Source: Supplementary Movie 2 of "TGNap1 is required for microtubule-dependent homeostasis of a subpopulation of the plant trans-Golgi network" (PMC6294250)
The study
The authors characterise TGNap1, an Arabidopsis thaliana protein of previously unknown function, and ask what it does at the trans-Golgi network (TGN), using mutants, fluorescent markers and live confocal imaging.

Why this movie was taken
It compares the TGN in living cotyledon epidermal cells of wild type (left panel, 2A) and the transcriptional null mutant tgnap1-2 (right panel, 2B). Both express YFP-Syp61, a TGN marker, shown in greyscale (brighter means more marker). The paper says this marker labels TGNs of different sizes, the larger ones Golgi-associated and the smaller ones Golgi-independent. These are close-up confocal time-lapses. Each panel has its own clock in seconds; both read 0.00 s at the start, but the last usable frame reads 12.84 s on the left and 0.00 s on the right, so the panels may not run together, and the right panel may play separately, pause or loop. Each panel has an unlabelled scale bar; the related still figure uses 1 µm, but the movie bar length is not stated.

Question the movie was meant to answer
How do YFP-Syp61-labelled structures behave over time in each genotype, and does their behaviour differ between wild type and tgnap1-2?

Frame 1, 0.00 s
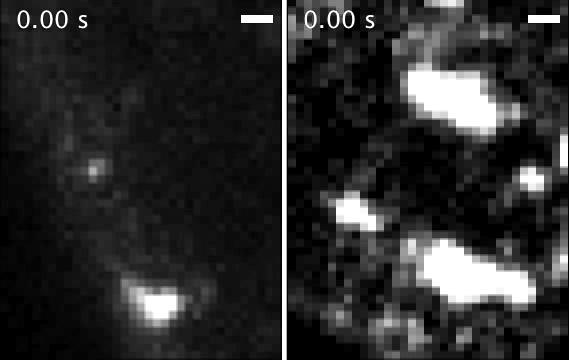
The trans-Golgi network (TGN) is the plant cell's sorting station: it sends cargo from the Golgi to the plasma membrane, cell wall or vacuole, and also serves as an early endosome. YFP-Syp61, a tagged SNARE, marks its membranes. In other plant work, Golgi-associated TGNs mature at the trans face of Golgi stacks and can shed Golgi-independent TGNs, which then travel separately. Long-range movement is driven mainly by myosins on actin, with microtubules implicated in slower movement and pausing. This comparison asks whether losing TGNap1 alters how these compartments move, separate or meet.

At the start, the wild-type cell holds one large, strongly labelled TGN and a small, dim one well apart from it. By size they are probably Golgi-associated and Golgi-independent respectively, but no Golgi marker is shown to confirm this. The tgnap1-2 cell has two large, elongated bodies with smaller puncta between and beside them, so both size classes exist without TGNap1. Each elongated body could be a single TGN, unresolved neighbours, or one still connected to a forming daughter. The mutant panel is displayed at much harsher contrast, with its large bodies saturated, so apparent size and brightness cannot be compared between genotypes. One frame says nothing yet about movement or separation.

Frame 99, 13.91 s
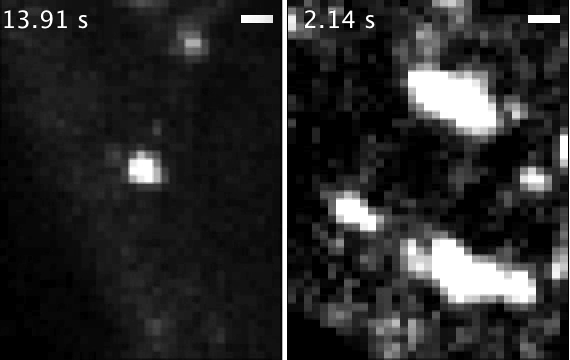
The wild-type TGN travels in bursts and remodels as it goes. If the large body is the same one throughout, it shifts little by 2.14 s while broadening into a lobed shape, advances about two and a half scale-bar lengths by 5.35 s, and is nearly stationary from 6.42 to 7.49 s. During this run it draws out a thin, curved, YFP-Syp61-positive tail, which fades to a narrow gap next to the body at 6.42 s but looks continuous at 7.49 s, with a separate dim punctum behind it. Probably a motor, most likely myosin on actin, pulls the body while attached membrane stretches into a tubule; no filament is labelled. Shedding of a Golgi-independent TGN would fit, but no lasting scission is shown. The sequence is then held at 7.49 s and skips ahead to 13.91 s, where a compact, tailless body lies further along. How the tail was lost is therefore not seen here, and this may be a different TGN. Other small puncta come and go within seconds.

The tgnap1-2 sequence was held at its first frame while wild type played, so only 2.14 s has elapsed there. Its large bodies barely move or change outline, whereas the wild-type body had already reshaped by then. That hints at reduced dynamics, but is too brief to conclude.

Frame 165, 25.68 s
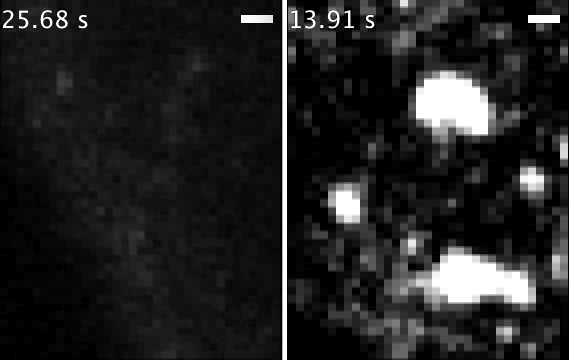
The tgnap1-2 TGNs stay put and remodel slowly, while the wild-type cell clears its large TGNs from view. Both wild-type bodies present at 13.91 s are gone from their places by 14.98 s, and no large one returns by 25.68 s, leaving only faint, transient puncta. The upper one probably travelled out: it lay little more than a scale bar from the field edge, and a punctum sits on that edge close by at 14.98 s. The compact body vanishes within one frame interval. The cytoplasmic haze does not change, so a shift of the whole focal plane is less likely than rapid exit from the plane or field, although neither is tracked.

Over 11.8 s the large mutant bodies shift by less than a scale bar, whereas the wild-type body covered about two and a half in a few seconds, strengthening the earlier hint of reduced motility. They are not inert: the smaller elongated body rounds up by about 7–12 s, the upper large body becomes dome-shaped late, and a small punctum beside the lower one becomes distinct by 11.77 s but hardly moves away. Incomplete separation would fit, as would a neighbouring TGN. Without TGNap1, coupling to cytoskeletal transport may be weakened, though one cell per genotype cannot establish this.

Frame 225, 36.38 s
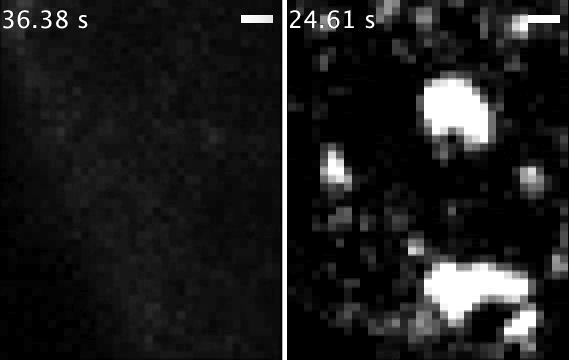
Loss of TGNap1 leaves the two largest TGNs nearly anchored, but not every TGN is immobile, which qualifies my earlier "stay put". The smaller rounded body holds its place until about 20–21 s on the mutant clock, then elongates and shifts by about 1.4 scale bars by 23.54 s. Another TGN, a dim punctum beneath the lower large body at 13.91 s, drifts along the field edge, brightens and enlarges by about 20 s, and comes to lie just beneath one end of that body, which extends a blunt lobe of its own from about 22 s. Some motor-driven transport therefore probably persists in tgnap1-2, and the lobe suggests membrane being pulled or remodelled. Neither fusion nor scission is resolved. The small punctum beside this TGN still has not left, making prompt release of a daughter less likely, though a tethered or neighbouring TGN still fits.

In wild type no large TGN returns. Faint puncta, probably Golgi-independent TGNs, appear and vanish within about 2 s, by fast transport or by leaving focus.

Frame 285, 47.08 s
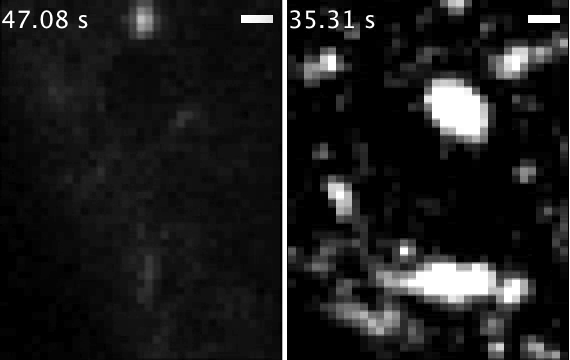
In tgnap1-2, a mobile TGN meets the anchored lower TGN, stays joined or closely apposed for several seconds, and then seems to come partly away. The body lying beneath its end joins it in an arch by 25.68 s, and the two then form one bar by 27.82 s as the blunt lobe retracts. The joined end bends down at 31.03 s. At 32.10 s its tip has gone, and a separate bright body lies about one scale bar below a shortened bead; by 33.17 s that body is dimmer and about two thirds of a scale bar further away. One part leaving while a bead stays fits transient docking or fusion followed by division, but a second TGN entering from the nearby edge is possible, and saturation hides small gaps. The opposite end tapers into a dimmer extension, while the adjacent punctum still has not left. The upper large TGN stays anchored and becomes smoothly oval. The smaller body moves back by about one scale bar, almost to where it lay before its earlier excursion.

In wild type, a brighter TGN appears at 44.94 s and is about one and a half scale bars further along in each of the next two frames, elongated along its path. Its identity is not certain, but this supports faster transport and shows that some TGNs still enter the focal plane.

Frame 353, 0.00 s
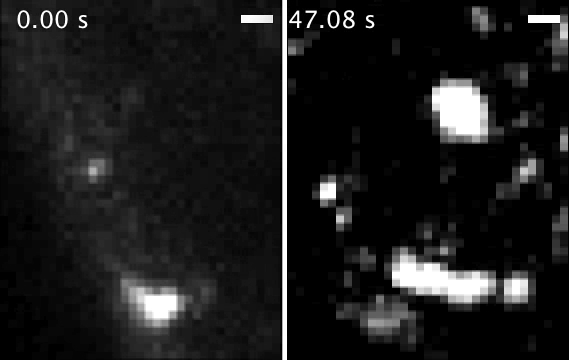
Without TGNap1, TGNs can still travel, so the defect looks selective: the two largest remain anchored while smaller ones pass them. In tgnap1-2, one TGN is bright beneath the end of the lower large body from 36.38 s. It lies close to where a piece appeared to leave that body at about 32 s, so it could be the same compartment or a new arrival. It touches or overlaps the bead and lower body at about 40.7–43.9 s, then passes beneath, covering roughly four scale bars by 47.08 s and dimming. Another appears between the large bodies at 39.59 s, with a faint tail, and is gone by 40.66 s. Motors and tracks therefore probably still work; the large TGNs may be poorly coupled to them or tethered.

The bead detaches visibly from the lower TGN by 37.45 s, yet remains beside it, favouring separation without release for this part. The punctum at the opposite end becomes continuous with the large body by about 38.5 s, by merging or unresolved overlap. The smaller body leaves a dim companion alongside, possibly incomplete separation.

In wild type, one punctum lingers near the edge for about 10 s, so not all its TGNs are fast. The large body's return is a replay.

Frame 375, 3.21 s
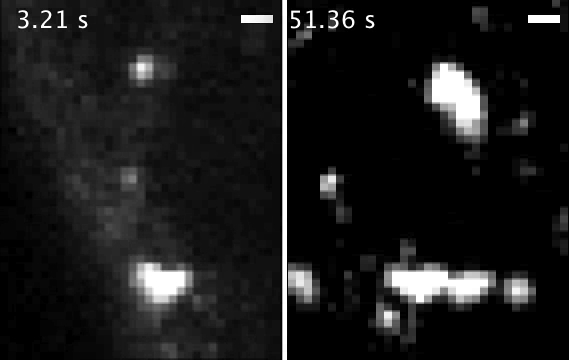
Without TGNap1, the large TGNs can still deform, but they neither travel nor release neighbours. From 47.08 to 51.36 s, the upper tgnap1-2 body lengthens in place, tapers, and becomes indented on one side. The lower bar narrows near its middle into two lobes. These waists could be early, unfinished scission or a boundary between docked TGNs reappearing; neither body divides. The separated bead keeps its gap and stays beside the bar, strengthening the case for separation without departure. Beneath the bar, the dim TGN resolves into a compact punctum, and another appears at the field edge by 49.22 s. Division and focus change are both possible.

The wild-type replay adds timing: the large body draws in its pointed side by 1.07 s, becomes two-lobed by 2.14 s and broad by 3.21 s, moving less than one scale bar. Its remodelling therefore precedes its run, perhaps as membrane is pulled in several directions. Small puncta appear about two scale bars apart between successive frames, consistent with fast transport, although their identities cannot be followed.

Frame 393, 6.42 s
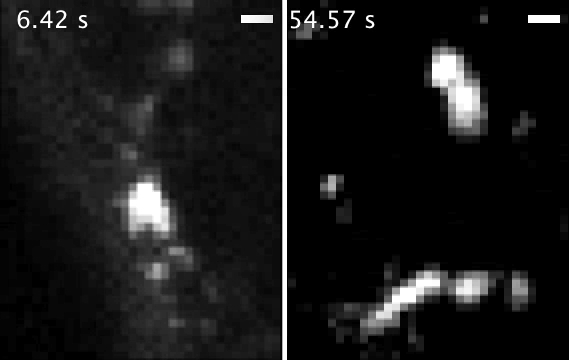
Wild-type TGN membrane is drawn into a tail that nearly breaks as the body slows. The body advances about one scale bar per frame to 5.35 s, its blunt rear projection thinning into a curved tail. By 6.42 s it has gone less than half a bar further and become compact, notched where the tail attached, with two dim remnants behind it. The link between them has faded almost to the level of the cytoplasm, but only across a very narrow gap. In the earlier pass the tail looked continuous again at 7.49 s, so a tubule too thin or out of focus probably still linked them; release of a Golgi-independent TGN is plausible but not yet shown.

In tgnap1-2, the lower TGN also stretches, but largely in place. One lobe tilts by 53.50 s, then within one frame becomes a narrow rod about three scale bars long at 54.57 s, probably pulled at its free end. A dim gap now parts it from the rounded lobe, which has not left. The upper body's waist deepens without dividing. General dimming there may help expose these boundaries, so fission remains unproven; the bead also stays put.

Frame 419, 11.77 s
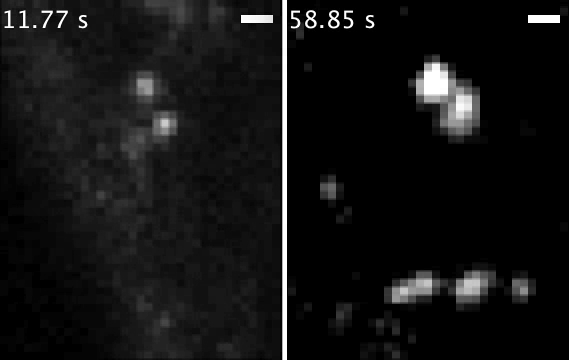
The wild-type TGN stretches and probably divides while travelling, in seconds the first pass had skipped. At 7.49 s the curved tail is continuous with the body. The TGN then runs nearly two scale bars by 8.56 s, with a dim tail fragment and a punctum behind it that also move forward, and bends into an arch with a short leading projection by 9.63 s. At 10.70 s a smaller bright body lies behind a dimmer, elongated piece, the two still joined by a dim bridge. By 11.77 s only small puncta remain: probably the bright body, now much dimmer, and the trailing punctum. About two thirds of the bright marker signal is lost in that one interval, so much of the membrane must have left the field or focus; the leading piece was already near the edge. Motor pulling at several points probably stretches the TGN and may divide it. The compact body at 13.91 s therefore may not be the same TGN.

In tgnap1-2, the narrow rod shortens, re-extends by 56.71 s and shortens again, suggesting repeated pulling without escape. Its gap from the rounded lobe persists, and the bead stays beside it. The upper body's waist fills, then a dim seam parts two lobes by 58.85 s; they remain in contact, so fission is unproven.

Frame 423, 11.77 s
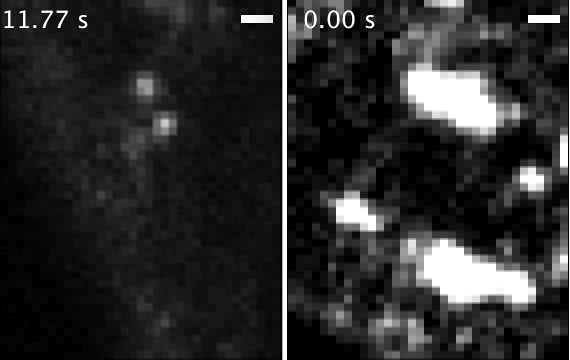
No new time passes in either cell: the wild-type sequence is held at 11.77 s and the tgnap1-2 sequence has returned to its start. The mutant TGNs' apparent re-expansion and merging is therefore a replay, not recovery or fusion.

Comparing start with end shows how little the large mutant TGNs travelled. After 58.85 s, the upper pair of lobes lies almost where the single upper body began, and the rounded lobe and bead lie within the lower body's original outline. The rod is the exception, lying almost wholly outside that outline. The smaller body's net shift is only about one scale bar. The punctum between the large bodies has faded from view, gradually and nearly in place, rather than leaving. Large TGNs therefore probably remain tethered or poorly coupled to transport without TGNap1.

The start is saturated, whereas the end is much dimmer, probably from bleaching or focus drift. The upper seam could thus be an old boundary newly exposed, which weakens the case for division there.

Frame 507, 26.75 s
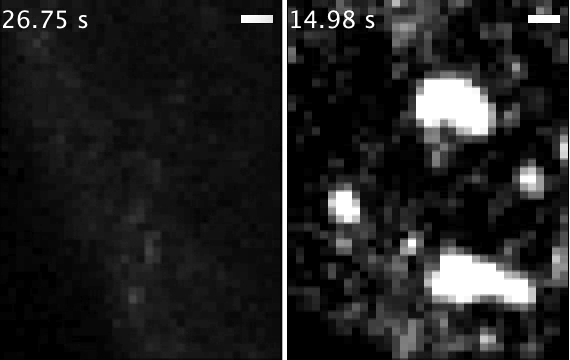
Both sequences are replaying, so this is mostly a closer look at known events, not new independent evidence. In tgnap1-2, the large TGNs draw in their edges without travelling. The shoulder at one end of the lower body resolves into a punctum by about 4–7 s, and a gap is clear by 11.77 s. The punctum hardly moves; the gap opens mainly because the large body's edge withdraws, a retreat that overall dimming may exaggerate. That fits a neighbour or daughter left in place, with no sign that it is carried away. The smaller body briefly looks two-part at 4.28 s, then rounds up as its narrow end dims. The upper body keeps its oblique shape to 9.63 s, then shortens into a dome; by 14.98 s a faint projection hangs from its indented underside, perhaps a tubule or an adjacent small TGN.

In wild type, the compact body seen at 13.91 s is gone by 14.98 s, while the cytoplasmic haze around it stays the same. Such abrupt loss favours rapid exit from the plane or field over gradual breakdown or a shift of the whole focal plane. Only faint puncta return.

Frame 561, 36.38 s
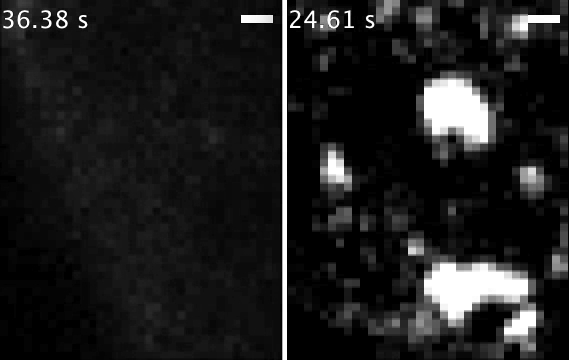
In tgnap1-2, TGN motion remains local: membrane stretches, but the two largest bodies hold their places. Although this is still replay, it clarifies the order of events. The smaller body is rounded until about 18 s, tilts and elongates by 21–22 s, and then shifts, mostly between 21.40 and 23.54 s, by about 1.4 scale bars before slipping back slightly at 24.61 s. Stretch before displacement suggests pulling at its leading end, probably by a motor or a moving cytoskeletal filament.

The arriving TGN is a dim punctum beneath the lower body already at 15–16 s; it drifts along the field edge and brightens by about 20 s, perhaps as it comes into focus. By 24.61 s it sits almost against one end of the lower body, while the new lobe grows near the opposite end, so contact alone is unlikely to draw it out. The upper body's underside projection persists but shortens, favouring attached or tethered membrane over a passing TGN.

Wild type shows only brief, faint puncta.

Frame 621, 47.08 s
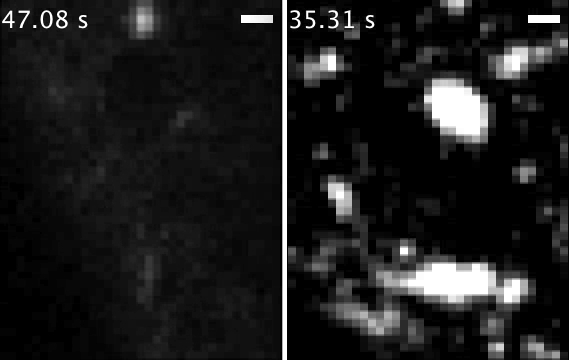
In tgnap1-2, smaller TGNs move in steps, and often back again, while the large ones reshape in place. This is still replay, but it shows that the smaller body retraces its path: it moves back about half a scale bar by 27.82 s, pauses and rounds up until 33.17 s, then elongates and moves on by 35.31 s, ending almost where it lay before its excursion. Repeated stretch with movement fits intermittent engagement with a motor or filament, without sustained transport. A punctum near the upper large TGN shifts about one scale bar between 31.03 and 33.17 s, lies most of the way back at 34.24 s, then is forward again and elongated at 35.31 s, if it is the same one.

The lower TGN's blunt lobe is still extended when the arriving TGN makes contact at 25.68 s, and withdraws by 27.82 s. Contact could have relieved tension there, but the timing is only a coincidence so far. At 32.10 s the joined end's tip is lost just as a bright body appears below it, so the visitor may have left again in part. The upper body's projection disappears as its indentation fills, suggesting reabsorption, though loss of focus is possible.

Wild type shows sparse, brief puncta, with the same brighter arrival from 44.94 s.

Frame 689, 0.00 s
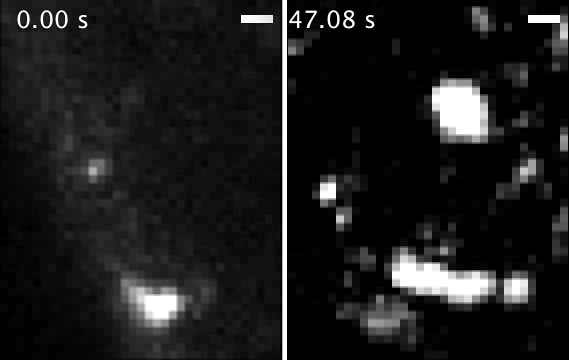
In tgnap1-2, a passing TGN pauses as it touches the lower large TGN, then crosses beneath without dislodging it. This is replay, but it adds timing: the traveller stays near the bead's end at 37–39.6 s, closes in by nearly one scale bar by 40.66 s, and then hardly moves for one interval, to 41.73 s, while in contact with the bead. It then covers a little over half a scale bar per second on average to 47.08 s, slower than the wild-type body's run of about 0.85. Brief docking or obstruction would explain the pause; either way, the contact does not hold it.

The lower TGN reshapes around stationary neighbours. Between 35.31 and 37.45 s its bright membrane extends about a quarter of a scale bar toward the punctum at one end and withdraws by a similar amount from the bead at the other. The bead hardly moves, so its gap may reflect retreat of the large body more than departure of the bead, though these shifts are near the limit of resolution. The corner where the punctum joined stays continuous to 47.08 s, favouring stable docking or merging, though saturation hides any boundary.

In wild type, the edge punctum stretches, shifts slightly and retreats by 57.78 s, as if confined, before the sequence restarts.

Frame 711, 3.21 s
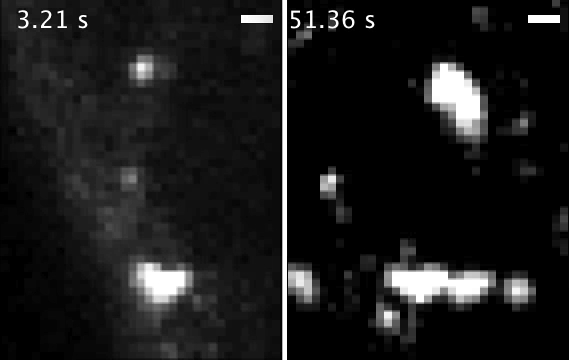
In tgnap1-2, the travelling TGN probably splits or unmasks two neighbours while the anchored ones only bend. This is replay, but it refines what happens beneath the lower body: by 48.15 s the broad, dim TGN has a brighter spot at one end and a faint streak pointing away. By 49.22 s the spot is a nearly stationary punctum, the streak has gone, and a new body lies at the field edge about one scale bar beyond it. One part leaving fits, though no connection is seen and the edge body could be an arrival.

The lower bar bulges on one side as its waist appears at 49.22 s, then flattens by 51.36 s while the waist persists. Membrane is probably redistributing between two lobes. The upper body tapers mainly after 49 s, before its indentation appears.

In wild type, a punctum's short tail at 2.14 s points toward the place where a punctum lay at 1.07 s, but one lies in nearly the same direction at 3.21 s. It could therefore be a trailing tail or a leading projection, and these may be one TGN shuttling over two scale bars per frame interval or several. Two puncta follow, so identity remains uncertain.

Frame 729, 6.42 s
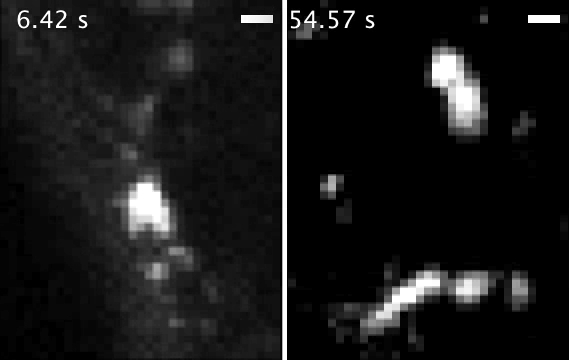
In wild type, the TGN's tail seems to thin by draining or retracting, not by being snapped as the body advances. This is replay, but it adds timing: the body and its rear projection both move forward to 5.35 s, the rear lagging slightly, so membrane thins between them. By 6.42 s the body has nearly stopped and become rounder, while two remnants remain almost exactly where the tail's bend and tip had been. Membrane in the link probably flowed back into the body, leaving the rear held. The gap is very narrow and the tail looked continuous at 7.49 s in earlier passes, so a thin or out-of-focus link may persist. Puncta line up ahead of the body at 5.35 s, consistent with a shared cytoskeletal track, though none is labelled.

In tgnap1-2, the edge body and the punctum beneath the lower bar fade from 52.43 s. The rod's free end then extends across the punctum's former position by 54.57 s. This offers an alternative to my pulling explanation: part of the rod's length may come from docking or merging with that TGN. The rounded lobe and bead stay put.

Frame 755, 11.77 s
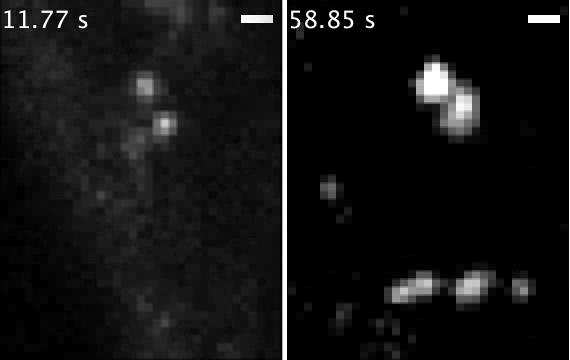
In wild type, the membrane behind the large TGN follows it rather than being left behind. This is replay, but it clarifies the order: the trailing punctum sits still while the body pauses from 6.42 to 7.49 s, then advances roughly one scale bar or more per frame, about two scale bars behind the body. A shared cytoskeletal track or a thin, unresolved tether would explain this, provided it is the same punctum each time. At 9.63 s the arched body's leading projection points roughly toward where the dim, elongated piece lies at 10.70 s, still joined to the bright rear by a dim bridge, so the front was probably pulled ahead while the rear lagged. By 11.77 s the front piece is gone and only a faint glow remains at the field edge ahead of it, so it was probably carried out of view. Splitting remains likely but unproven.

In tgnap1-2, the rod's inner end stays put while its free end withdraws, re-extends at a shallower angle by 56.71 s, and withdraws again. Repeated brief pulling fits better than stable docking, though changing focus could contribute.

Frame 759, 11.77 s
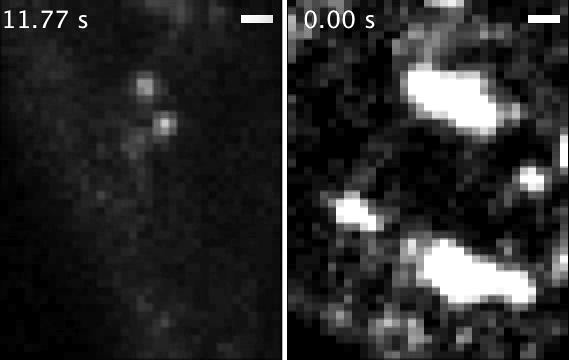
Neither cell gains new time: wild type is held at 11.77 s, and the tgnap1-2 sequence restarts from 58.85 s, so the apparent swelling and rejoining of its TGNs is not fusion or recovery.

The end-to-start comparison again shows anchored large TGNs. Without TGNap1, the upper pair, the rounded lobe and the bead end where the large bodies began, consistent with tethering or weak motor coupling. The small punctum between the large bodies is bright at the start and absent at the end, but it dimmed gradually while hardly moving, in step with the general loss of signal. Its absence is therefore better explained by bleaching or slow defocus than by transport, and it does not count as a mobile TGN.

The rod lies almost wholly outside the lower body's starting outline. Drawn-out membrane or an added, docked TGN could explain this, and saturation at the start prevents choosing between them.

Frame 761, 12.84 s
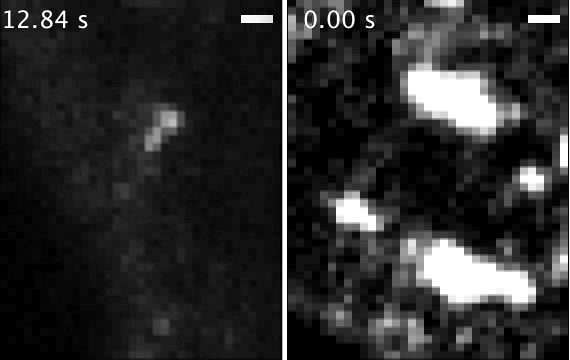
In wild type, TGN membrane still links up or stretches out after the large body has apparently come apart. Of the two puncta present at 11.77 s, the brighter barely moves by 12.84 s but gains a narrow arm nearly one scale bar long, while the other is no longer where it was. The arm could be a tubule drawn from this TGN, toward where a faint patch lay just before. It could also be the missing punctum, which would have had to cover nearly two scale bars to dock there, or that faint patch coming into focus. A tubule or close docking fits best; fusion is not shown.

The pieces seen at 11.77 s may therefore still have been connected out of focus. This TGN is a doubtful origin for the compact body seen at 13.91 s in earlier passes, because that body carries at least one and a half times its marker signal. More membrane would have to rejoin or come into focus, or the compact body is a new arrival.

The tgnap1-2 sequence is held at its start, so it adds nothing new about that cell.

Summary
The TGN sorts cargo from the Golgi and receives endocytosed material. YFP-Syp61 shows its membranes moving and reshaping. In the wild-type cell, a large TGN, probably Golgi-associated, becomes lobed by 2–3 s, then advances about 0.9 scale bar per frame (1.07 s) to 5.35 s, thinning a tail behind it. It slows, runs again, arches at 9.63 s, draws apart into two pieces joined by a dim bridge at 10.70 s, and is reduced to small puncta by 11.77 s as much of its membrane leaves view. No large TGN returns after about 15 s, although one smaller TGN runs in at 44.94–47.08 s and then lingers near the edge.

In the tgnap1-2 cell, the two largest TGNs hold their places for 58.85 s while bending, narrowing and stretching. A smaller TGN joins the lower one at 25.68 s; at about 32 s part of the joined end seems to leave, while a bead remains, clearly apart by 37.45 s but never departing. Smaller TGNs still move: one small body makes an out-and-back excursion (about 21–36 s), and another TGN pauses on contact at about 41 s, then passes beneath the lower body by 47 s. Motors and tracks therefore probably still work. Later passes were replays, except that the first skipped most of the wild-type break-up, which the second supplied.

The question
The movie answers partly. The wild-type large TGN travels, draws out a tail and apparently divides or leaves (0–12.84 s), whereas the large tgnap1-2 TGNs reshape, stay almost in place and mostly keep their neighbours beside them (0.00, 47.08, 51.36 and 58.85 s). That is the clearest difference, consistent with impaired release or movement of Golgi-independent TGNs. Other work describes TGNap1 as linking TGNs to microtubules and needed for the microtubule-dependent formation and movement of a TGN subpopulation (PMC10567756), but no filament is labelled here. It is not a general arrest, because small mutant TGNs travel and one part may have left at about 32 s. With one cell per genotype, different contrast, a saturated mutant display, dimming and possible focus changes, neither a rate difference nor true fission is established. Without Golgi or cytoskeletal markers, the cause and Golgi association also remain unknown.

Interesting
1. In tgnap1-2, large TGNs stay anchored while a smaller one passes. TGNap1 may selectively link large TGNs to transport, or its loss may leave them tethered. Moderate confidence in the pattern, low in the cause. Track many TGNs by size with Golgi, actin and microtubule markers, then depolymerise each filament separately and test complementation.

2. When a TGN visits the lower mutant body, one part appears to leave at about 32 s while a bead stays beside it. This could be docking and undocking, fission, or two unrelated neighbours; a hidden tether could hold the bead. Moderate confidence in the bead's gap, low in fission or in the leaving part's origin. Use faster, unsaturated volumetric super-resolution imaging and photoconvert one part to test membrane continuity.

3. The wild-type tail nearly breaks at 6.42 s, looks continuous at 7.49 s, and a trailing punctum then follows the body. A thin tubule may persist, or both may share a track. Low confidence, because puncta cannot be identified between frames. Test with fast volumetric imaging, photobleaching across the gap, and actin and microtubule markers.

